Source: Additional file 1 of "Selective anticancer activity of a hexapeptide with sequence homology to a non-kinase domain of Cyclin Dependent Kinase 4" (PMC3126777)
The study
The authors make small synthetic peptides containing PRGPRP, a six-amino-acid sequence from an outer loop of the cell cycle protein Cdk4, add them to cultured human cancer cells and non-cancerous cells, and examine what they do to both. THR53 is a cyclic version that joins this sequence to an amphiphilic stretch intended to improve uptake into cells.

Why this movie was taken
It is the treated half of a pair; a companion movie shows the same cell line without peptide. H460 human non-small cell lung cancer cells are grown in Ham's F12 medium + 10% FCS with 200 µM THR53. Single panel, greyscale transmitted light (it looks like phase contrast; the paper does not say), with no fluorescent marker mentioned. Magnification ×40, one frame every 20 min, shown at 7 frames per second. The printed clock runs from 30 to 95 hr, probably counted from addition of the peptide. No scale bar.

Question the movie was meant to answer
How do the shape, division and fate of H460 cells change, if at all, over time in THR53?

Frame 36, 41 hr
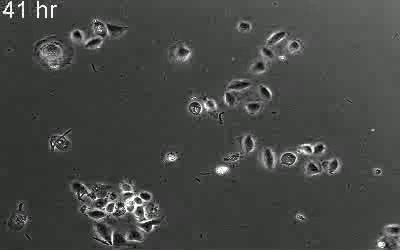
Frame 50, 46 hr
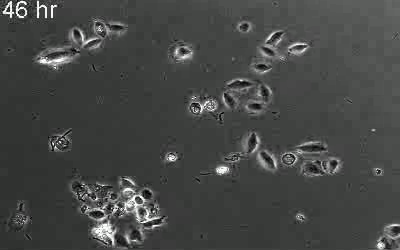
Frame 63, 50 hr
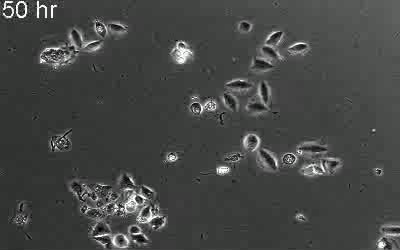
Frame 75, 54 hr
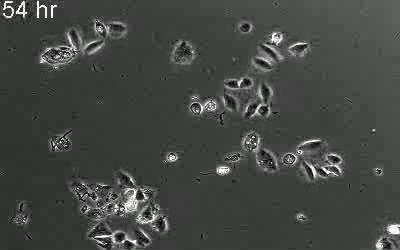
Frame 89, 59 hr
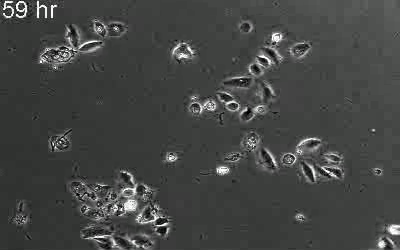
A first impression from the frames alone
A failed cleavage is followed one cycle later by a many-lobed mitosis that leaves two cells. Seen: the cell cleaves by 41 hr (frames 35-40) and looks like one long cell at 44 hr (frame 46). It stays single and smooth for about 20 hours, brightens at 64 hr (frame 107), becomes a cluster of several bright lobes at 65 hr (frame 109), and is at least two attached cells by 67-71 hr. Known: a cell that fails cytokinesis keeps doubled chromosomes and centrosomes and can form a multipolar spindle at its next mitosis. Inference: cytokinesis failure under THR53 may produce tetraploid cells that still pass G1, so the peptide's damage would include division quality and not only cell loss. This is the only cell here in which both the suspected failure and the next mitosis can be followed. Untreated cells can also look lobed when neighbours divide together, so the lobes alone are not proof.

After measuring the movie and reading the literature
Divided lung cancer cells merge, then divide abnormally
A lung cancer cell in the drug split in two, merged back into one about four hours later, and a day later divided into several lobes that became two cells; an untreated cell went through nearly the same sequence, so the drug is not needed for it.

The first reader described one THR53-treated H460 cell that seems to cleave, reunite and divide oddly a cycle later. Frame by frame this holds. It cleaves at f33, the sisters sit side by side until f43, and at f44 there is one long cell. The border between them falls from 185 to 25 grey levels in one 20-min step; a neighbouring pair that stays divided keeps about 200 for 30 frames. The cell stays single for about 21 h, rounds as one ring, breaks into at least three lobes at f109-112 and ends as two cells.

The reader said only this cell shows both the failure and the next mitosis. That stands, but it is not the only one to re-merge: 6 of 16 treated divisions outside the dense colony do so, two of them while vacuolating and perhaps simply dying.

The untreated movie limits the drug reading. There, one cell cleaves, loses its border between f22 and f23, rounds as one large cell at f51-52, divides into three lobes and leaves three cells. The sequence therefore occurs without peptide, and it is known: PMC4891019 shows sisters fusing hours into cytokinesis, and multinucleate cells dividing in three, then fusing to leave two.

What stays open is rate. Against 6 of 16 treated I count 1 of 36 untreated, plus 1 doubtful; p is 0.002-0.013. Without the two dying cells, and keeping only followable controls, it is 4 of 16 against 2 of 31, p = 0.16. I scored it unblinded, after seeing the events, in one field each, and related cells are not independent. It is a lead on frequency only. The paper's DNA histograms at half the dose show no extra high-DNA cells, which also counts against it. ATP falls at 100 uM by 96 h and could be a cause; that is untested.

Seen: re-merging, one rounded mitosis, several lobes, two cells, an untreated repeat. Untested: two nuclei, doubled ploidy, extra spindle poles, cause. The size test for ploidy failed. Nuclear and membrane markers with blinded scoring in replicate wells would settle rate and mechanism. The source passages and Figs 2, 4, 5, 6 and 7 do not show it. Overall this is a real event of a known kind.

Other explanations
1) Sisters overlap and remain two cells (8%). For: no membrane marker. Against: single outline for 21 h, one ring at mitosis. 2) Compression or splice artefact (2%). For: ghost blocks at f44. Against: the single state survives later codec refreshes, and a kept pair keeps its ridge. 3) Lobes at f109 are blebbing (15%). For: bright, saturated lobes (63 saturated pixels at f110). Against: separate cores and clefts at f111-113. 4) Fusion after complete abscission rather than regression: cannot be told apart here. 5) Spontaneous H460 behaviour with no THR53 effect (40%). For: the untreated repeat, and p of 0.06-0.16 in the strict counts. Against: 6 of 16 against 1-2 of 36. 6) Furrow collapse as part of dying, for example with falling ATP. Fits (252,150) and (340,150). Does not fit the target, which lived and divided, or (243,82), smooth for about 14 h more.

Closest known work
Nearest, opened: PMC4891019. Chrysotile-treated LC-HK2 and RPE-1: about 20% of mitoses re-merge after 4-16 h in cytokinesis (examples at 7 and 3 h); multinucleate cells then enter multipolar mitosis, including three cells that fuse to leave two. Same sequence; different agent and lines, and there labelled. Opened in passages: PMC6721694, heat-stressed MGC-803 and MCF-7, where polyploid cells from cytokinesis failure or fusion divide multipolarly more often than bipolarly; PMC3071733, multipolar mitosis in HK2 lung cancer cells with fusion at telophase or cytokinesis. Not opened: PMC3208627, PMC13267767. Search for THR53/PRGPRP returned only the source paper on this peptide. Left as new: the sequence in H460 with and without THR53, and a possible rate difference.

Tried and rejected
Rounded-cell area as a ploidy test: segmentation joined neighbours, unusable. Misplaced crops in checks (C, D) were redone in checks. Ridge line for the kept treated pair missed the border in a check and was corrected; the upper kept pair's line in a check missed and is unused, so only one treated and one control kept pair have a ridge measurement. First count of about 15 against 34 was from scattered sheets; replaced by the listed 16 and 36. Early-versus-late comparison in a check used rough numbers and is not used. Dense treated colony and fibroblast movies not scored.

